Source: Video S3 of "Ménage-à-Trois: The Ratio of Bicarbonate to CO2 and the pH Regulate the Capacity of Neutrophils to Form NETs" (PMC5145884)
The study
The authors isolate neutrophils from the blood of healthy human donors and test how bicarbonate, CO2 and pH of the culture medium relate to the formation of neutrophil extracellular traps (NETs, released decondensed chromatin), with and without added stimuli.

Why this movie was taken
It is the live-imaging part of the experiment in RPMI medium with different bicarbonate concentrations under 5% CO2, with no added NET inducer. An opening card gives the layout: top panel 0 mM bicarbonate, bottom panel 48 mM bicarbonate, both with 5% CO2. Green is Sytox Green (5 µM), a DNA dye that does not enter cells with an intact membrane; it stains extracellular DNA and the nuclei of cells whose membrane is no longer intact. The grey image beneath looks like transmitted light (not described in the caption). Methods describe Z-stack maximum projection and gamma correction. One image every 10 min for 240 min; red numbers are minutes. Scale bar 20 µm.

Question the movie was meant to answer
Do the neutrophils, and their Sytox Green signal, behave differently over time at the two bicarbonate concentrations?

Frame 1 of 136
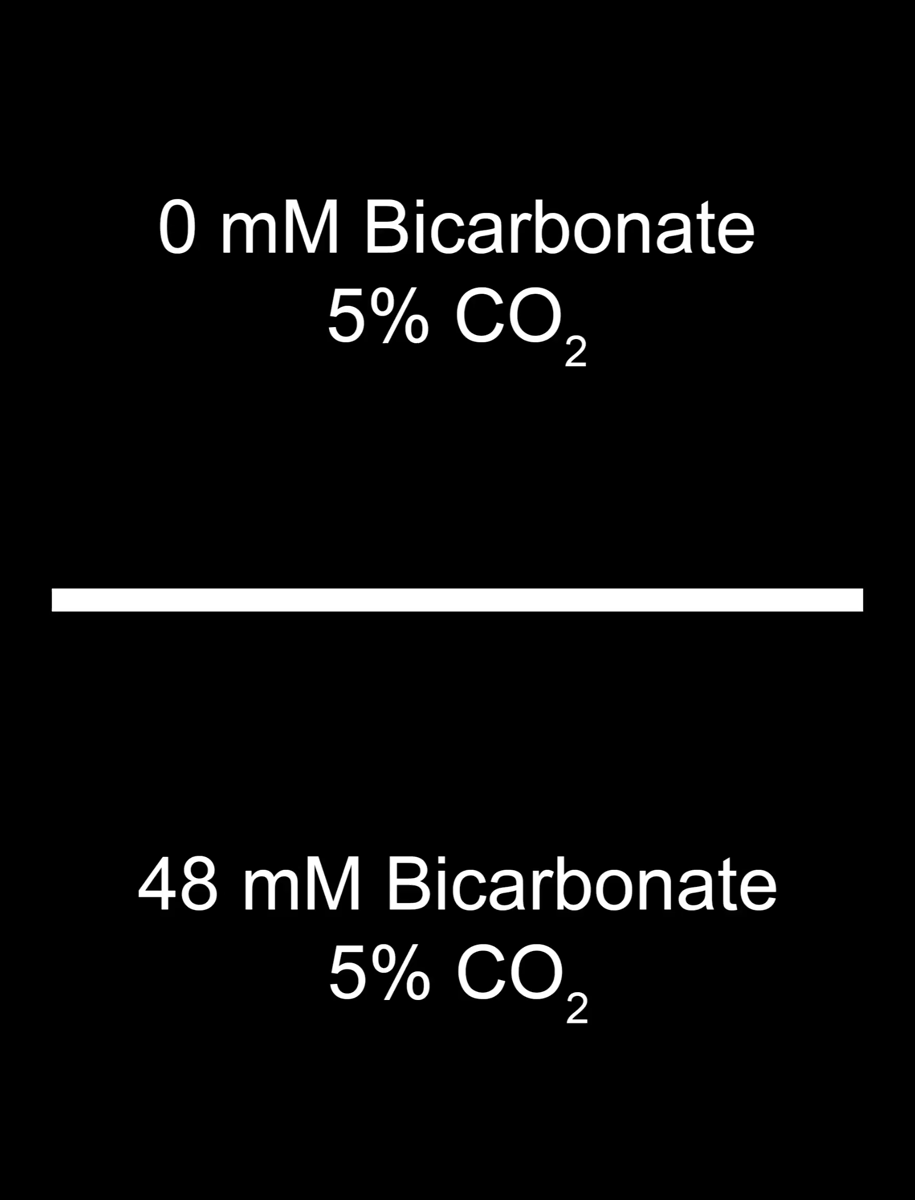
Human blood neutrophils are short-lived, motile phagocytes that normally keep their lobed nucleus sealed behind an intact plasma membrane. From other work, a strongly activated neutrophil can decondense its chromatin, helped by granule proteases such as elastase and by PAD4, a calcium-dependent enzyme that citrullinates histones; the nuclear envelope and then the plasma membrane give way, and DNA spills out as a NET that traps microbes. Sytox Green will report the membrane step: intact cells stay dark, and DNA lights up once the dye reaches it. A compact lit nucleus could equally mean necrosis or late apoptosis, so spread, diffuse DNA would be the better sign of a NET.

With no inducer added, the experiment asks whether the medium alone changes this behaviour. Bicarbonate and dissolved CO2 together set pH, so at the same 5% CO2 the 48 mM medium should be clearly more alkaline (about 7.7 by calculation) and the 0 mM medium acidic, depending on its other buffers. Bicarbonate and pH therefore vary together here, and this comparison alone cannot separate them.

The frame is only the card naming the two conditions, 0 mM above and 48 mM below; no cells are shown yet, so their starting state is unknown.

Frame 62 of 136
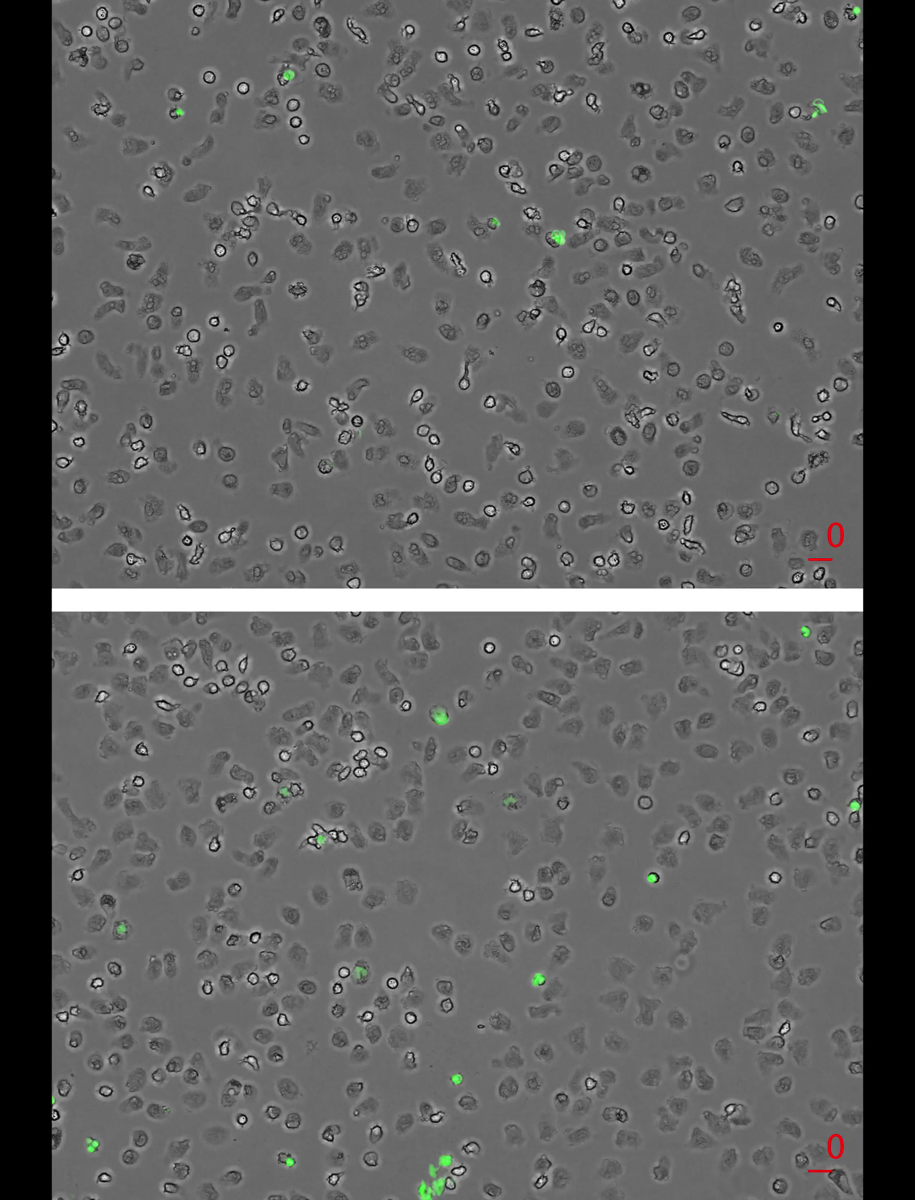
At the start of imaging, nearly all neutrophils in both media still have intact membranes: they exclude Sytox Green, even though many have already settled and spread. Flat, low-contrast cells, some with visible nuclear lobes, lie among rounder, sharply outlined ones. From other work, such spreading reflects integrin adhesion and actin remodelling, and does not by itself mean NET formation. Several cells at 0 mM are drawn out lengthwise, suggesting they are polarised for crawling, but a single time point cannot show movement. The smallest ring-like or crenated cells could be unspread neutrophils or leftover red cells.

About half a dozen cells or fragments are lit at 0 mM and roughly twice as many at 48 mM, including a cluster at the field edge. Most signals are compact or patchy, so they probably mark cells damaged during isolation, though early NET release cannot be excluded. Because the baselines differ slightly, new Sytox-positive cells will tell more than the totals.

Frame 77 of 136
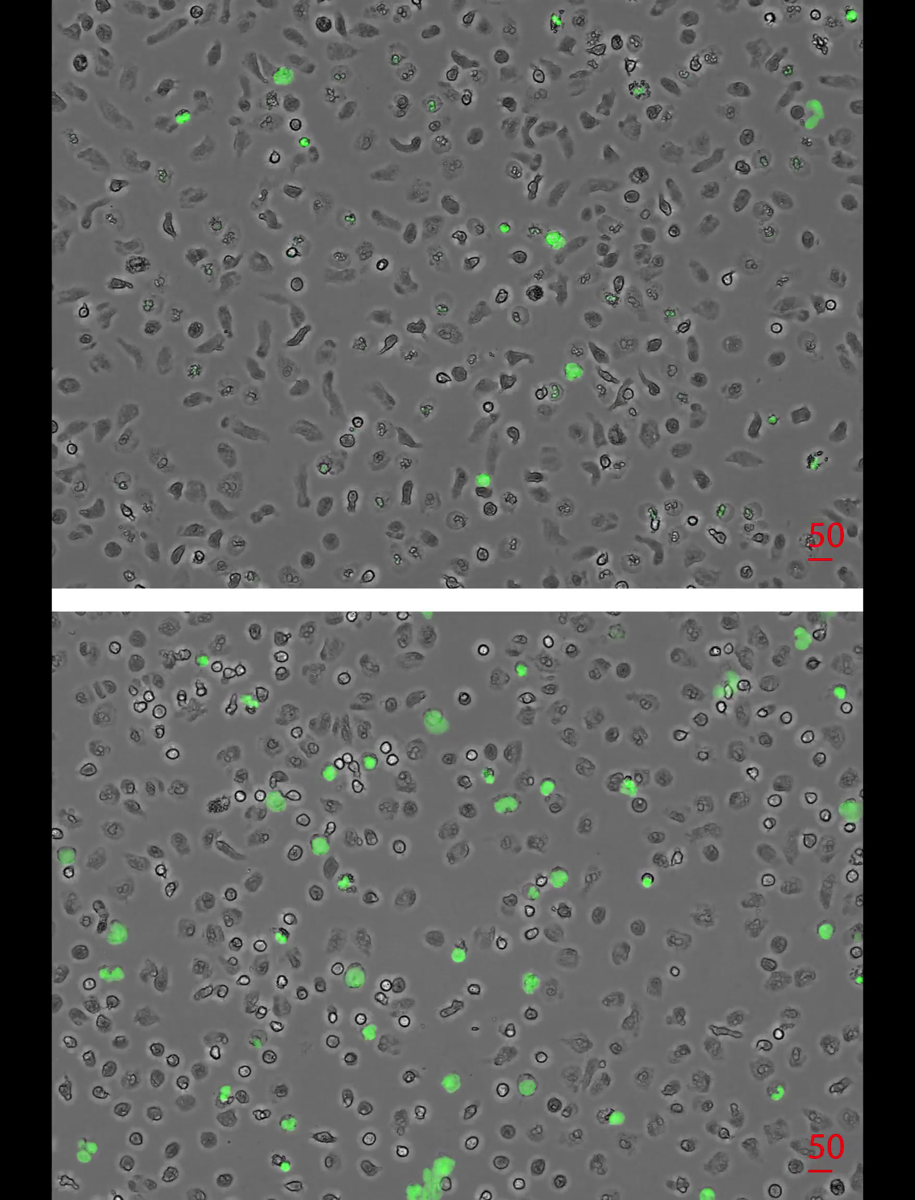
At 48 mM bicarbonate, more and more neutrophils are losing their membrane barrier, one by one: the Sytox-positive count roughly triples in 50 minutes to around 40, while most neighbours still exclude the dye. Many of these nuclei first light up as compact or lobed bodies, then swell over 20 to 40 minutes into rounded, softer-edged masses up to about a whole cell wide. That order suits chromatin decondensing as its packing loosens, a step toward NETs, though no threads extend and necrotic swelling remains possible. Several nuclei lit at the start also expanded, so isolation damage alone explains them less well. In other work, alkaline pH raised calcium entry even in resting neutrophils and, with a calcium ionophore, histone citrullination by PAD4 (PMC5767187), a plausible cause here.

Neutrophils in both media shift position between early frames, at 48 mM at least as much as at 0 mM during the first 20 minutes. By 50 minutes most unlit cells at 48 mM have settled with rounded outlines, while many at 0 mM remain elongated. Only about ten cells at 0 mM are brightly lit, a few also swollen. Others there have flattened around clumped centres with faint Sytox specks, possibly early leakiness, but gamma correction may exaggerate so weak a signal.

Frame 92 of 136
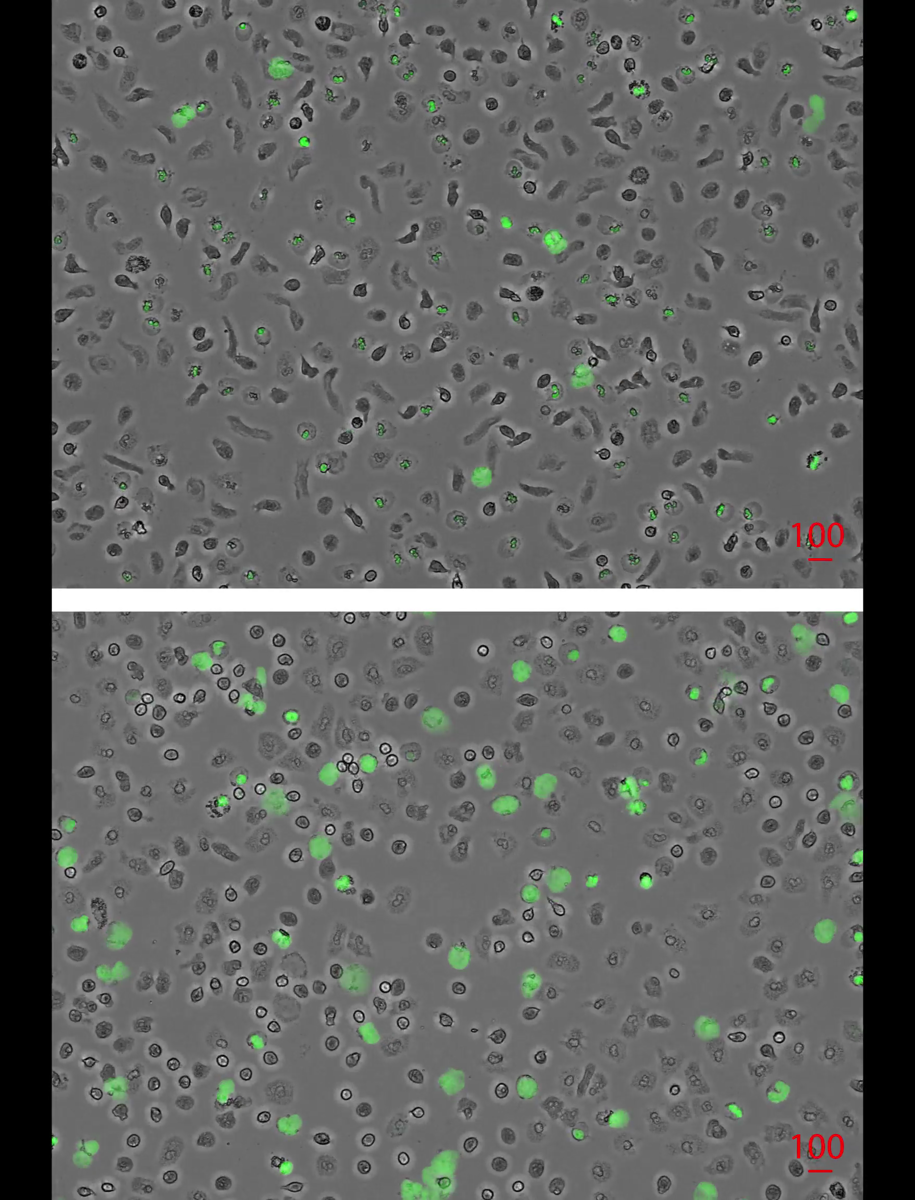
Neutrophils in the two media now seem to be losing their membrane barrier in different ways. At 48 mM bicarbonate, new cells keep lighting up singly, to roughly 65. Many go from small compact bodies to broad rounded masses within 20 to 40 minutes, and some older masses turn dimmer and blurred at the edge. That fits chromatin loosening and its DNA thinning out as it spreads, though necrotic swelling is not excluded and no threads are visible. At 100 minutes two flattened neighbours have also just lost their lobed centres and turned pale, yet still exclude the dye.

At 0 mM, the specks I called faint have brightened steadily and are now present in roughly 75 flattened cells, so real dye entry looks more likely than a display effect. With them, lit nuclei at 0 mM outnumber those at 48 mM, about 85 to 65. But they stay small and clumped, typically near 40 square micrometres against about 220, probably because the membrane leaks while the chromatin remains condensed. Acid stress could do this; apoptosis is less expected, since acid medium delayed it in other work (PMC4560393). A few cells there do swell, and many unlit neighbours stay elongated and change shape, some still crawling. Counting lit cells alone would mislead; nuclear expansion separates the conditions better.

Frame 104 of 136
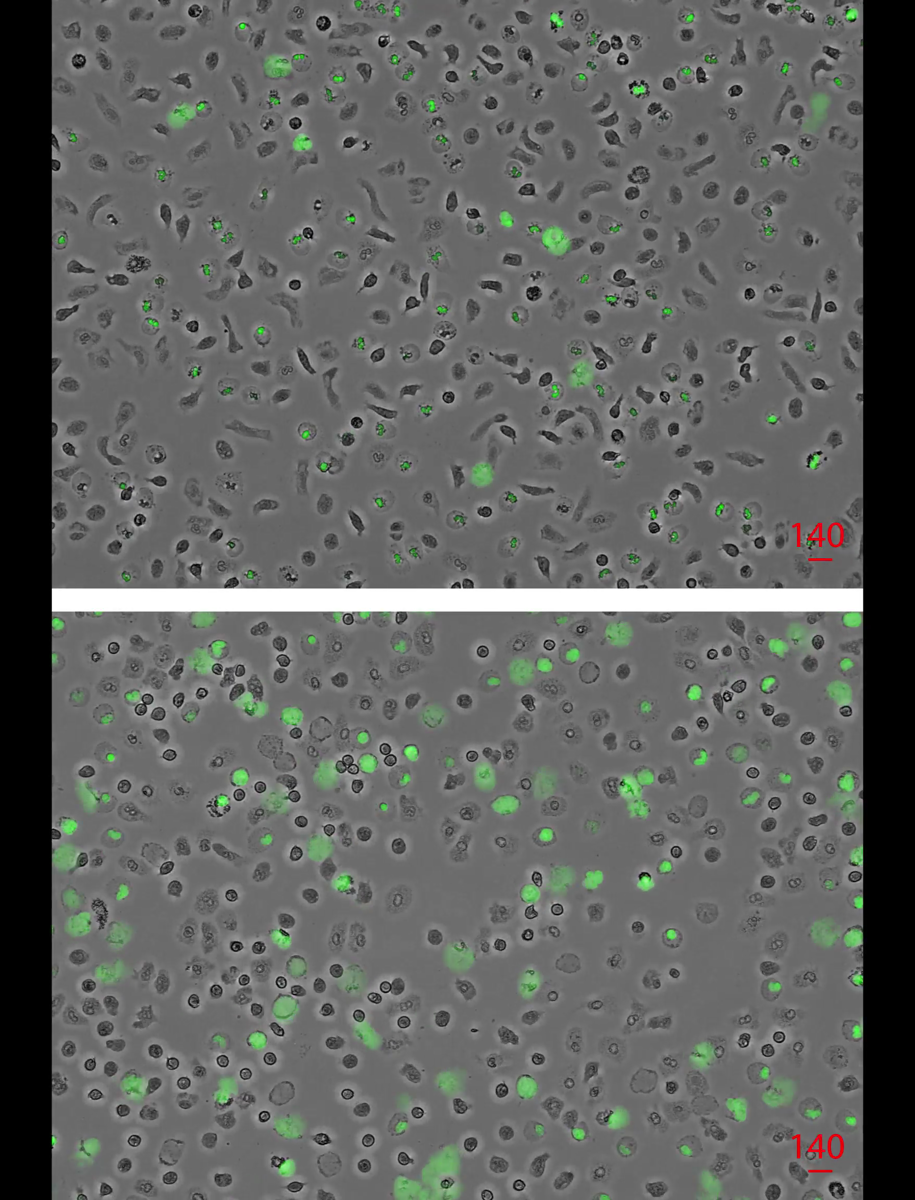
At 48 mM bicarbonate, some neutrophils now dismantle their nucleus before the plasma membrane gives way. Flattened cells lose their lobed centre within 10 to 20 minutes and round up into pale, smooth-edged discs that still exclude Sytox Green. One then fills with dye across nearly its whole width within about 10 minutes, by 120; its neighbour stays dark until then and lights only faintly at 130, brightening slowly afterwards. This fits chromatin decondensing and mixing with the cytoplasm inside a sealed cell, the order described for NETosis, in which chromatin expands to the membrane and the cell rounds up before rupture (PMC6138659). It is harder to explain by simple rupture. About ten more such discs are still dark at 140 minutes.

The compact-then-swollen sequence is therefore not the only route here, and most newly lit cells still show small, compact or lobed nuclei at first. The lit count reaches roughly 115. Older masses keep fading and blurring, probably as DNA disperses, though bleaching could contribute. At 140 minutes a diffuse Sytox-positive cloud lies outside any cell, so some DNA has probably been released.

At 0 mM, neutrophils mostly change shape, a minority still crawling; the specked nuclei brighten but remain condensed, and few new masses form.

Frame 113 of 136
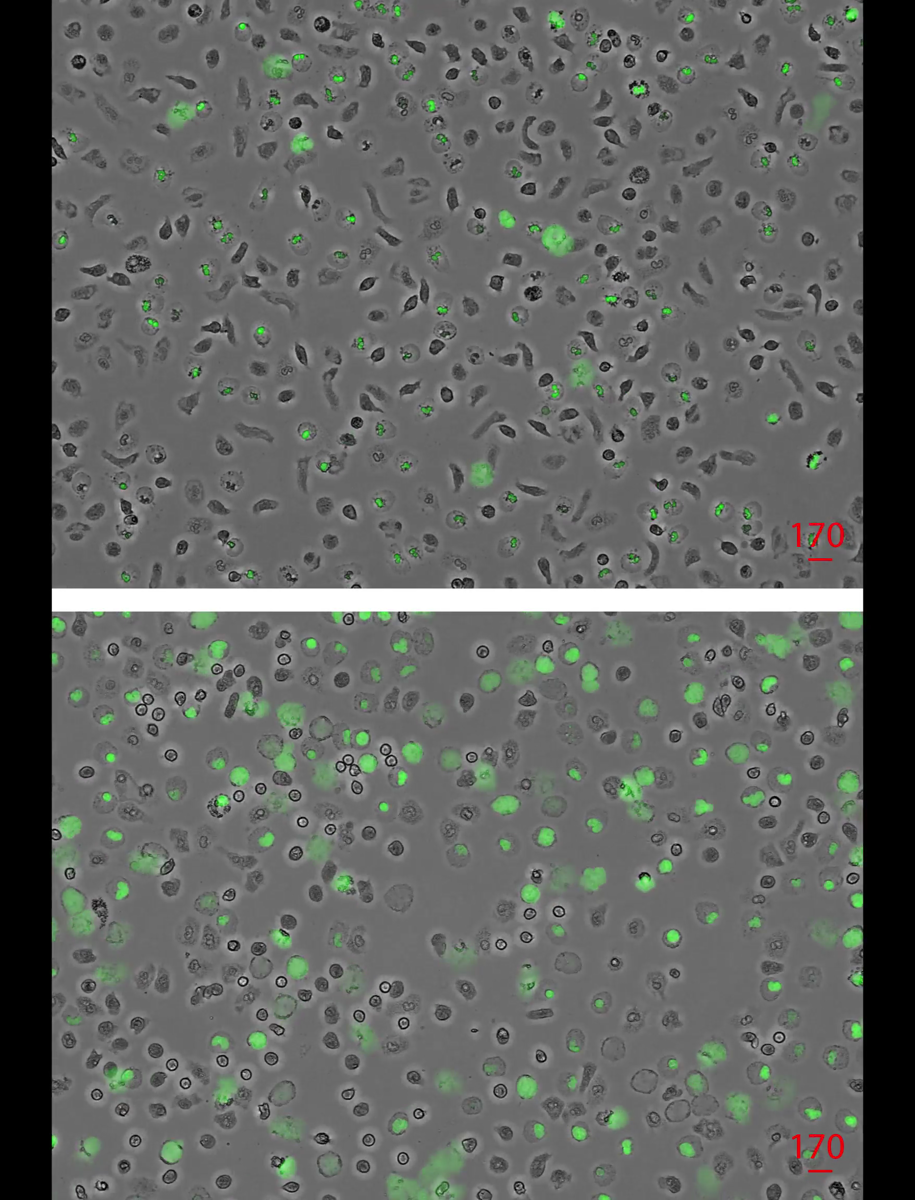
At 48 mM bicarbonate, some neutrophils now rupture and spill their loosened chromatin, the most direct NET-like release so far. Three pale discs that excluded Sytox Green at 140 minutes open abruptly: in two, lit DNA bulges through a gap in the outline at 150, and in the third a diffuse cloud escapes at 160 and lies beside the nearly empty shell. Another disc fills across its width by 170, while others admit dye only faintly. No threads extend, but DNA has left these cells. In other work, swelling chromatin itself can tear the membrane (PMC6138659), which would fit here.

New discs keep forming: one flattened cell with a clear lobed centre loses its lobes over 30 minutes and becomes a pale, rounded disc that stays dark. The disc that lit up so broadly earlier has faded to an outlined shell while its neighbour brightens; bleaching alone would not easily explain these opposite changes, whereas leaking DNA would. Many other cells newly light up as compact or lobed nuclei, bringing the count to roughly 160. Many small ring-like cells stay dark, their brighter centres from 160 minutes probably reflecting focus.

At 0 mM, unlit neutrophils mostly change shape in place, and a few travel; the swollen masses are the same few, and specked nuclei remain condensed.

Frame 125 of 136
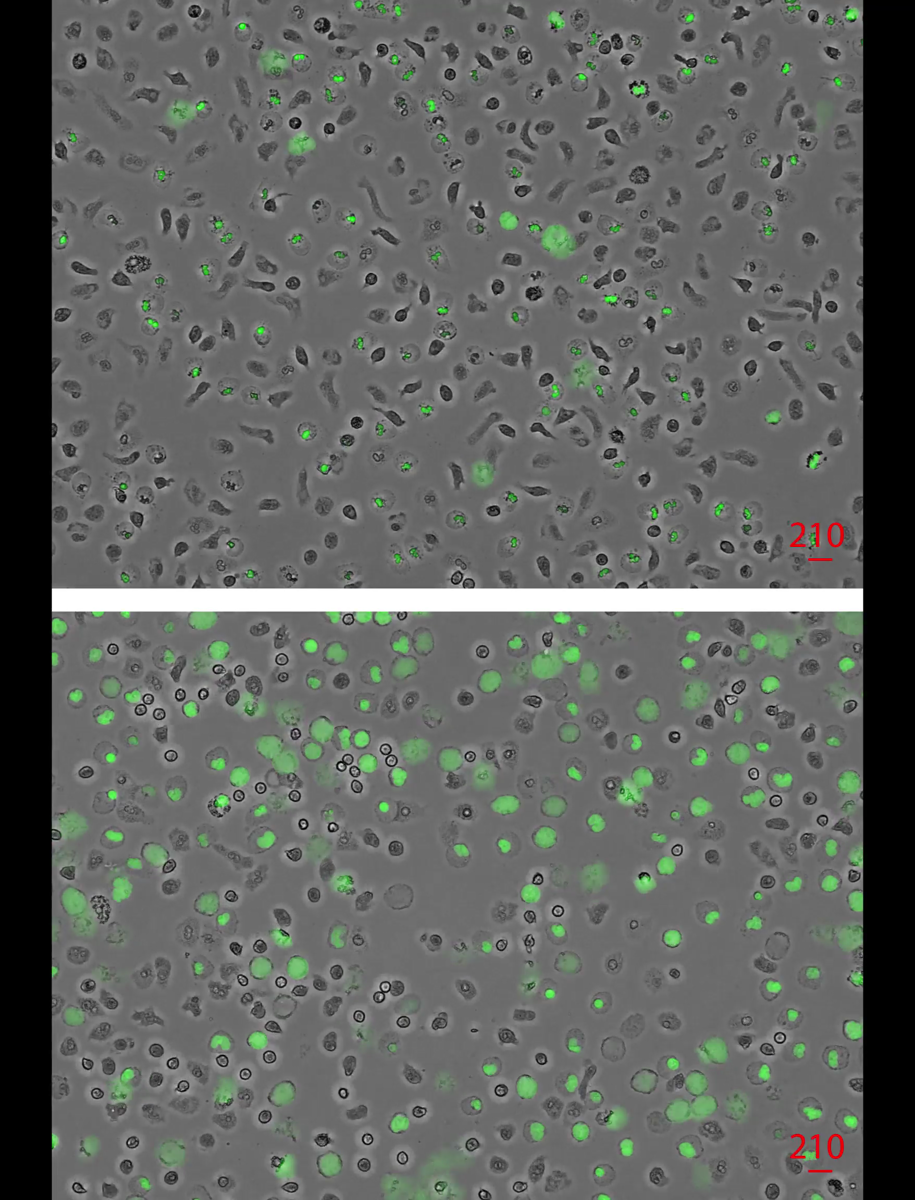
At 48 mM bicarbonate, most neutrophils that had sealed their dissolved nuclei inside pale discs now lose their membrane barrier. Between about 180 and 210 minutes, at least six discs that were dark at 170 take up Sytox Green, and their outlines remain. They do so at two speeds. Two neighbours fill across nearly their whole width in a single 10-minute step, and DNA from one spills through a tear in its edge by 200; the others brighten gradually from a faint glow, suggesting a slower leak. Where filling is abrupt, the dye finds DNA throughout the cell at once, so the chromatin had probably already spread through the cytoplasm. Nuclear breakdown before membrane failure is thus a recurrent route here, with variable timing: at least three discs stay dark for the full 40 minutes. It is not the only one, since many newly lit cells still show compact or lobed nuclei; the visible count reaches roughly 180.

Meanwhile, several diffuse older masses fade almost to nothing while compact nuclei stay bright. Dispersal of thinned DNA is likely, with nuclease digestion or bleaching possible contributors; counting lit cells now underestimates total deaths. No threads are visible.

At 0 mM, unlit neutrophils mostly change shape in place, few travelling; specked nuclei remain condensed, and most of the few swollen masses dim.

